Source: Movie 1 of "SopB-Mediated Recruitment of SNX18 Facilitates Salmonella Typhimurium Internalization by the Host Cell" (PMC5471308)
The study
The authors ask whether SNX18, a host sorting nexin with SH3, PX and BAR domains, plays a part when Salmonella Typhimurium invades cells. They use live confocal imaging, mutant bacteria, and raised, lowered or mutated SNX18.

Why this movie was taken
It is part of the basic description of SNX18 in living cells early in infection. Human embryonic kidney HEK293 cells stably express SNX18 tagged with EGFP (green). The bacteria are wild-type Salmonella (strain SL1344) expressing mRFP (red). The large field on the left carries a clock, running from 0.0 to 9.0 min in the first and last frames. Two zoomed panels on the right are labelled 1 (infected cell) and 2 (non-infected cell); whether they run in step with the main clock is not stated. The caption gives 0.1 min between frames and 1-5 min post infection, which does not match the printed clock. No scale bar is shown.

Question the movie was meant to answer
Where is SNX18 in the cell, does its distribution change over time when bacteria are present, and do infected and non-infected cells differ?

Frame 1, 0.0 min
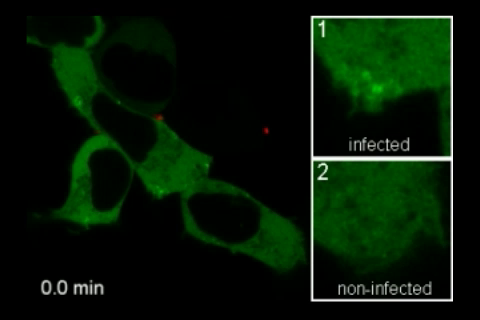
SNX18 is a host protein that binds and bends membrane: in other work its PX-BAR unit binds phosphoinositides, notably PI(4,5)P2, and its SH3 domain binds dynamin and the actin regulator N-WASP. Wild-type Salmonella uses a type III secretion system to inject effectors such as SopB and SopE, which alter phosphoinositides and drive actin into ruffles that engulf the bacterium. The movie asks whether this attack draws SNX18 from the cytosol to the membrane.

At the start, most SNX18-EGFP is a cytosolic reserve, filling the cytoplasm evenly and leaving the nuclei dark; one neighbour expresses much less. A minority is already concentrated at the cell margin. In the infected cell, bright puncta cluster at an uneven, protruding edge, probably a ruffle, while the non-infected cell is nearly uniform, with at most a faint spot at its border. The puncta are compact and brighter than the adjacent cytoplasm, which favours local recruitment, although folded membrane or thicker cytoplasm could add signal.

One mRFP bacterium touches the infected cell where it meets the dim neighbour, and another lies free of the cells. None is visible at the SNX18 cluster itself, so the bacterium responsible may be out of this optical plane, or the puncta may be ordinary membrane traffic.

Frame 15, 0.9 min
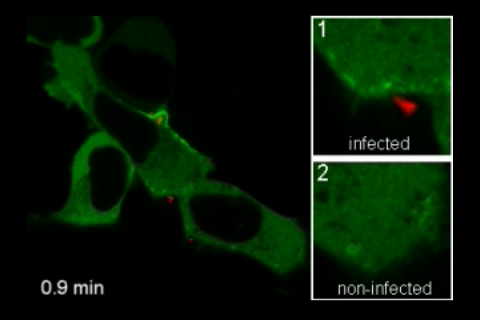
*Salmonella* is now provoking a local membrane response, and SNX18 joins it within about 20 s of the first frame. At the bacterium touching the boundary with the dim neighbour, SNX18 first overlies the mRFP signal, reaching about 1.6 times the cytosolic level by 0.4 min. From 0.7 min it rises into a loop outside the bacterium, and by 0.9 it also lines the adjoining free margin. This fits a ruffle forming an entry cup, probably as injected effectors change phosphoinositides and actin and so create curved membrane that SNX18 can bind. Stacked membrane may add some brightness, and complete engulfment is not shown. Meanwhile the infected cell's cytosolic SNX18 falls by about a fifth while the non-infected cell's stays level, so the reserve is probably being drawn onto membrane rather than bleached, although the cell may also have thinned in this plane. The upper-left cell also throws out lobed protrusions, with no bacterium visible at them.

The zoomed edge behaves differently: its bulge flattens and its cluster breaks into small marginal puncta before a motile bacterium arrives near 0.7 min. My earlier reading of this edge as an infection ruffle is therefore weaker. Faint patches in the non-infected cell also suggest that some SNX18 recruitment is ordinary membrane turnover.

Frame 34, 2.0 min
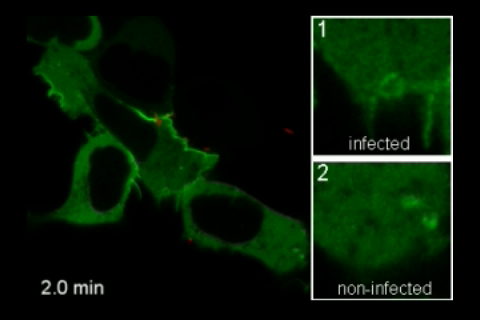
The infected cell's membrane response spreads beyond the first contact site. SNX18 on the free margin nearly doubles between 0.6 and 1.1 min, forming an almost continuous rim before bacteria are seen along that margin, from about 1.6. The cytosolic reserve, down by more than a quarter at 1.2 min, then levels off, while the non-infected cell's stays constant. This fits effector-driven phosphoinositide and actin changes spreading sideways, with later bacterial contacts perhaps sustaining them as the margin becomes jagged and extends a pointed lobe. The raised loop flattens by 1.4 min, and from about 1.0 the first bacterium lies on the infected cell's side of the SNX18 line. That suggests uptake, but one optical plane cannot prove it. In the lower-left cell, bacteria touch the border at 1.4-1.6 min, and SNX18-lined spikes follow there.

SNX18 also marks what are probably fluid-filled macropinosomes. At the zoomed infected edge, several bacteria pass by 1.6 min and leave; by 2.0 min a ring has emerged from the marginal puncta with no mRFP inside. The non-infected cell forms smaller rings from about 1.0 min, the clearest lasting through 1.8 min before compact patches replace them. SNX18 recruitment to curved membrane is therefore also part of ordinary uptake, which infection may amplify.

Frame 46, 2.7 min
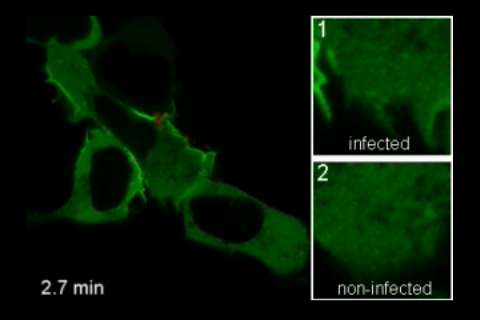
SNX18 recruitment now proves reversible and brief at the ring-like structures. The zoomed infected cell's ring stays clear through 2.2 min, fades at 2.3 and is nearly lost by 2.4, while the non-infected cell's two patches vanish one after the other by 2.7. SNX18 probably returns to the cytosol as a closed vesicle's phosphoinositides are converted (in other cells PI(4,5)P2 falls as a macropinosome closes, PMC4179697), although the structures could also have left the optical plane. A bacterium beside the ring at 2.1-2.3 min never enters it, which supports the view that it is a macropinosome and not a bacterial vacuole.

By contrast, SNX18 persists at the bacterial contact with the dim neighbour, where the mRFP signal becomes a larger cluster, probably as more bacteria attach. Others stay docked along the free margin, whose pointed lobe draws back into an SNX18-edged fold. In the lower-left cell, spikes thicken into an SNX18-rich ruffle after a bacterium touches there at 2.1 min. The upper-left cell's lobes flatten, yet their edge keeps a bright SNX18 line with no bacterium held along it. Sustained contact may therefore prolong recruitment, but it is not required, and internalisation remains unproven.

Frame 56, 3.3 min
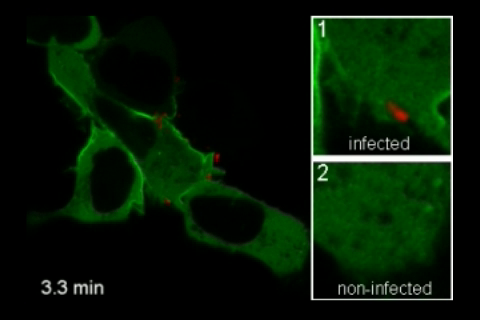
Docking and SNX18 recruitment now come apart. One *Salmonella* is seen at the zoomed infected edge by 3.0 min and is still held there at 3.3, against a protrusion the cell had extended before it arrived. Cytoplasm fills in around the bacterium, perhaps the start of wrapping, but SNX18 there barely exceeds the cytosolic level. Effector delivery may not yet have altered the membrane, or a cup may lie outside this plane. Other bacteria entering the gap with the lower-left cell are gone by 3.3, consistent with brief, near-surface swimming.

The lower-left cell's SNX18-rich ruffle collapses into a smoother rim with one remaining spike, even as bacteria pass. On the free margin, the infected cell pushes out a new finger by 3.0, before bacteria are seen beside it at 3.3. The boundary cluster keeps its SNX18 rim. My link between sustained contact and prolonged recruitment is therefore weaker: SNX18 seems to follow membrane remodelling rather than attachment itself. The non-infected cell shows only faint spots.

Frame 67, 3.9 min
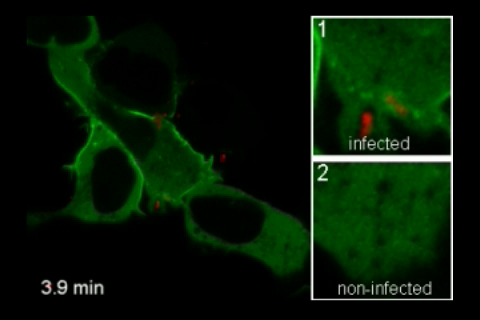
SNX18 now reaches the docked *Salmonella*, well after attachment. The bacterium at the zoomed infected edge stays nearly fixed, with little SNX18 around it through 3.5 min. From about 3.7 min faint puncta appear, and by 3.8-3.9 SNX18 overlies the bacterium itself, at about 1.4 times the cytosolic level, and dots the adjoining margin. My separation of docking from recruitment is better read as a delay of 0.6-0.7 min at this site, probably the time needed for effectors to alter phosphoinositides and actin. The bacterium shifts slightly inward and its mRFP falls by about half as SNX18 gathers, so it may be sinking into the cell or merely leaving the optical plane; no closed SNX18 ring proves uptake.

A second bacterium arrives by 3.7 min and settles in a notch between protrusions, with cytoplasm extending beside it but little SNX18 lining it. Its arrival could also have helped trigger the puncta.

On the free margin, the finger folds back into a jagged, SNX18-lined edge as the nearby bacterium separates from it. The boundary rim persists. The non-infected cell loses its faint spots and builds no comparable cluster.

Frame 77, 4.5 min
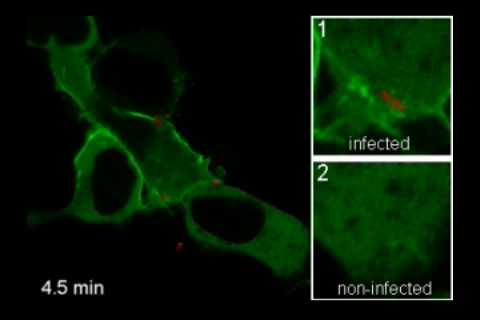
SNX18 recruitment on the docked *Salmonella* peaks and then leaves it, the strongest sign so far of an entry event. SNX18 overlying and flanking the bacterium reaches about 1.7 times the cytosolic level at 4.1-4.2 min and is back near it by 4.5, a burst of under a minute. The infected cell meanwhile builds SNX18-rich folds outside the bacterium, probably a ruffle driven by effector-triggered phosphoinositide and actin changes, and a separate cluster beside it climbs to about three times the cytosolic level by 4.5. The bacterium now lies within the cell outline with its mRFP steady since 3.9 min, so its earlier dimming no longer suggests that it was leaving the plane. SNX18 may be leaving a maturing cup or vacuole as its lipids change, but one optical plane cannot prove closure.

The second bacterium dims at 4.0 and is gone by 4.1, its fate unknown. Another settles from 4.0 at the junction with the lower-right cell without SNX18 rising above the cytosolic level on it, although a rounded SNX18-containing lobe appears nearby by 4.3-4.5, probably a new ruffle. The non-infected cell stays diffuse.

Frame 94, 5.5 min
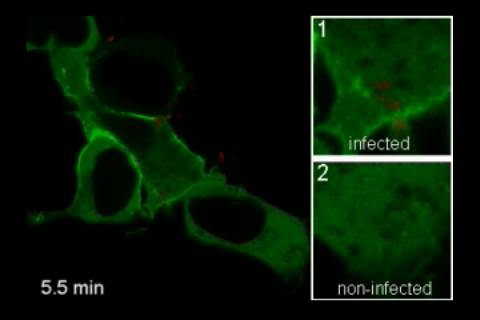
The infected cell now closes over the docked *Salmonella*, and SNX18 declines as the ruffle resolves. SNX18 on the bacterium itself stays at or just below the cytosolic level, while the cluster beside it keeps brightening to about 3.6 times that level at 4.8 min, more than half a minute after the burst on the bacterium peaked. The two are therefore separate pools, and the later one probably belongs to folded ruffle membrane. It then shrinks to a remnant by 5.5. Meanwhile the outer folds fill with cytoplasm and merge, giving by 5.3 a smooth SNX18-lined margin outside the bacterium. This is the best evidence yet for uptake, with SNX18 probably released as phosphoinositides change and actin disassembles, though no closed vacuole is resolved.

The bacterium's mRFP dims from 5.1, while a second mRFP patch appears deeper inside, perhaps another bacterium entering this plane. At 5.5 a third contacts the new margin, with some SNX18 around it.

The bacterium at the lower-right junction is gone by 4.6, yet its lobe persists and spreads into a fold, so remodelling outlasts visible contact. Another touches the junction between the two left cells at 4.9-5.1, and small SNX18-lined protrusions follow there. The non-infected cell stays diffuse.

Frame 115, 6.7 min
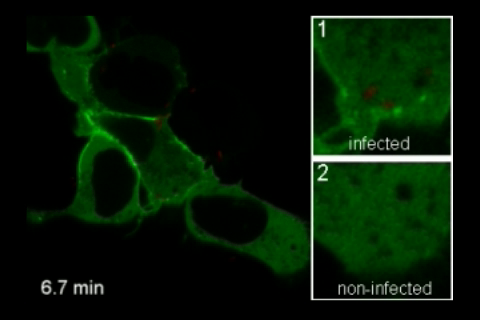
The infected cell keeps remodelling its membrane outward while the *Salmonella* already within its outline stay free of SNX18. The third bacterium, with SNX18 on and beside it through 5.6 min, is gone by 5.7, leaving a small lobe. A hooked, SNX18-rich fold rises along the same margin at 6.5, and by 6.7 cytoplasm extends beyond the former SNX18 line, which is now separate puncta inside the cell outline. The ruffle has probably folded over, trapping curved membrane that still holds SNX18.

The two inner mRFP signals persist and the deeper one turns slightly, but neither gains a ring. This supports SNX18 acting briefly at entry rather than coating a settled vacuole, although closure is unresolved. A third, much fainter mRFP spot lies deeper from 6.2, beside a dark, SNX18-free hole.

In the non-infected cell, a similar unlined hole becomes distinct by 6.3, probably a vacuole or mature macropinosome, so such holes are not specific to infection. Bacteria touch this cell's surface at 6.2 and 6.6 min but are gone in the next frames, without SNX18 gathering there: brief contact alone is not enough.

A bacterium touches the lower-right junction at 6.1, and spikes stand there by 6.7. SNX18 also brightens in folds between the two left cells, where contact occurred earlier. The boundary bacteria remain, but their mRFP is dimming.

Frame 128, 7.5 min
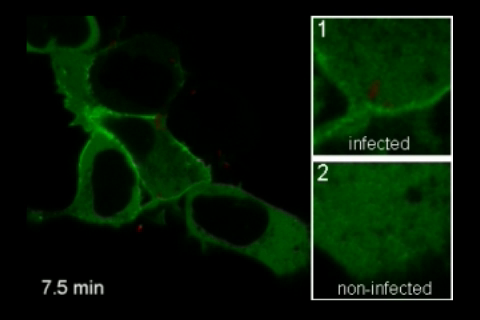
The infected cell now withdraws its outward ruffle, and SNX18 settles into a smooth line along the plasma membrane. The separate puncta fade between 6.7 and 7.0 min, and by 7.2 a continuous SNX18 margin stands almost where they lay, with only a faint veil of cytoplasm outside. I was probably wrong that the ruffle had trapped them inside: they more likely marked the ruffle's base, exposed again as actin support was lost.

Of the two *Salmonella* inside this margin, the larger mRFP signal persists without an SNX18 ring, while the one against the membrane dims, probably leaving the plane. SNX18 thus still follows remodelling membrane more than the settled bacterium.

The upper-left cell becomes spiky along its free margin by 7.5, and SNX18 intensifies at its junction with the lower-left cell, with no bacterium visible there. Another bacterium near the lower-left cell ends up free of it. The non-infected cell's SNX18-free vacuole drifts slightly, still unlined.

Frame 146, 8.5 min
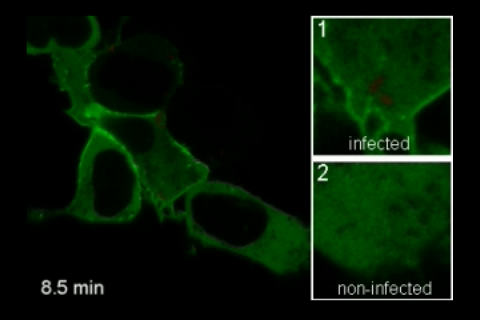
The infected cell throws out a new SNX18-rich ruffle beneath the settled *Salmonella*, and it folds back towards the cell body. Isolated SNX18 fragments appear outside the margin at 7.7 min, join into a curved sheet by 8.0, then fill with cytoplasm and meet the cell by 8.3. By 8.5 SNX18 lines a small loop around dark fluid and a neighbouring arch. Neither contains mRFP, so this is probably a forming macropinosome, though closure is unproven. The process bridging to the lower-left cell meanwhile withdraws, opening the gap between them.

The *Salmonella* near the membrane regains its mRFP by 8.3, so its dimming was a temporary shift in focus. Both bacteria remain without SNX18 rings while fresh membrane beside them is lined, again favouring recruitment to remodelling membrane over settled bacteria.

The upper-left cell's spikes shorten and its SNX18-rich junction shrinks. The non-infected cell's unlined vacuole deforms from 7.8 and is lost by 8.5, through shrinkage, fragmentation or leaving the plane.

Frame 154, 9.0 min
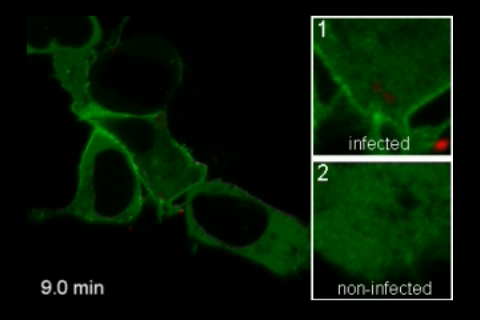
The infected cell's small fluid loop collapses, leaving SNX18 concentrated in a compact spot at the cell margin. Its dark lumen narrows through 8.7 min, breaks into puncta by 8.8-8.9 and is gone by 9.0, while the neighbouring arch persists. The loop may have flattened as actin support was lost, or pinched off a macropinosome too small or too deep to see, so my macropinosome reading remains unproven. A *Salmonella* touching the loop's outer side at 8.6 is gone by 8.7. A bright one lies by the process towards the lower-right cell at 8.7 and again at 9.0, without an SNX18 cup.

The two settled *Salmonella* still lack rings. At the boundary with the dim neighbour the mRFP cluster has almost faded, through bleaching or loss of focus, yet SNX18 still lines the contact. Across the movie, SNX18 comes and goes with membrane remodelling, including short bursts on bacteria as they enter, and its marginal enrichment is most sustained in the infected cell rather than on settled bacteria.

The lower-left cell re-forms a thin bridge to the infected cell. In the non-infected cell, an unlined dark space returns by 8.8-9.0, so the vacuole had perhaps only left the plane.

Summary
SNX18-EGFP behaves as a cytosolic reserve that cells draw onto membrane while they remodel it, probably through phosphoinositide binding, curvature sensing and actin partners. At 0.0 min it was mostly diffuse, with some marginal puncta. At the boundary with the dim neighbour it covered a bacterium by 0.4 min and rose into a loop outside it by 0.9. SNX18 on the infected cell's free margin nearly doubled by 1.1 min as its cytosolic level fell by more than a quarter; the non-infected cell's cytosolic level did not fall. Rings without bacteria formed and vanished between about 1.0 and 2.4 min, fitting macropinocytosis. At the zoomed infected edge, a *Salmonella* docked by 3.0 min; SNX18 rose on it from 3.7, peaked at 4.1-4.2 at about 1.7 times the cytosolic level and left by 4.5. A separate cluster beside it peaked at 4.8 and shrank to a remnant by 5.5 as the cell margin closed outside. Two *Salmonella* then stayed within the cell outline without SNX18 rings to 9.0 min, while nearby folds gained and lost SNX18. Effector-driven ruffling probably explains much of this, but actin, lipids and vacuole closure were not observed directly.

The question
The movie answers most of it. SNX18 is cytosolic with scattered puncta (0.0), then accumulates on margins, ruffles and entering bacteria (0.4-2.7, 4.1), and does not coat the settled *Salmonella* (6.7, 9.0). The infected cell loses cytosolic SNX18 and keeps a margin about 1.8 times its cytosolic level through 9.0 min, whereas the non-infected cell shows brief rings and patches before 2.7 min and no lasting rim. The comparison is weaker than its labels suggest. The zooms run with the main clock: panel 1 is the middle cell's lower edge and panel 2 the far tip of the lower-right cell. That cell is not free of bacteria, which touch its junction with the infected cell at 4.0-4.5 min and its surface at 6.2 and 6.6 without an SNX18 burst. One field, early puncta and no bacteria-free control leave causation unproven.

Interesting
1. SNX18 reached the boundary bacterium within about 20 s of the first frame but the zoomed one only 0.6-0.7 min after docking. This could reflect effector delivery; moderate confidence, because contact at the boundary predates the movie. Test SopB, SopE and secretion mutants alongside PI(4,5)P2, PI(3)P and actin reporters.

2. The infected cell's response outran its visible bacteria: the free margin filled with SNX18 before bacteria were seen there, and the boundary with the dim neighbour stayed enriched to 9.0 min as its mRFP faded. A signal may spread across the cell, or folded and apposed membranes may simply add fluorescence. The enrichment is clear, its cause uncertain. Compare SNX18 with a membrane dye and a junction marker, with and without bacteria.

3. SNX18 lined brief, bacterium-free rings in both zooms, whereas later dark holes in both cells were unlined. SNX18 may mark only early macropinosomes, on which it has been found in HEK cells (PMC2966440); moderate confidence for the rings, low for the link to the holes, which were not tracked from a ring. Follow fluorescent dextran in fast volumetric imaging with SNX18 depletion or PX-BAR mutants.

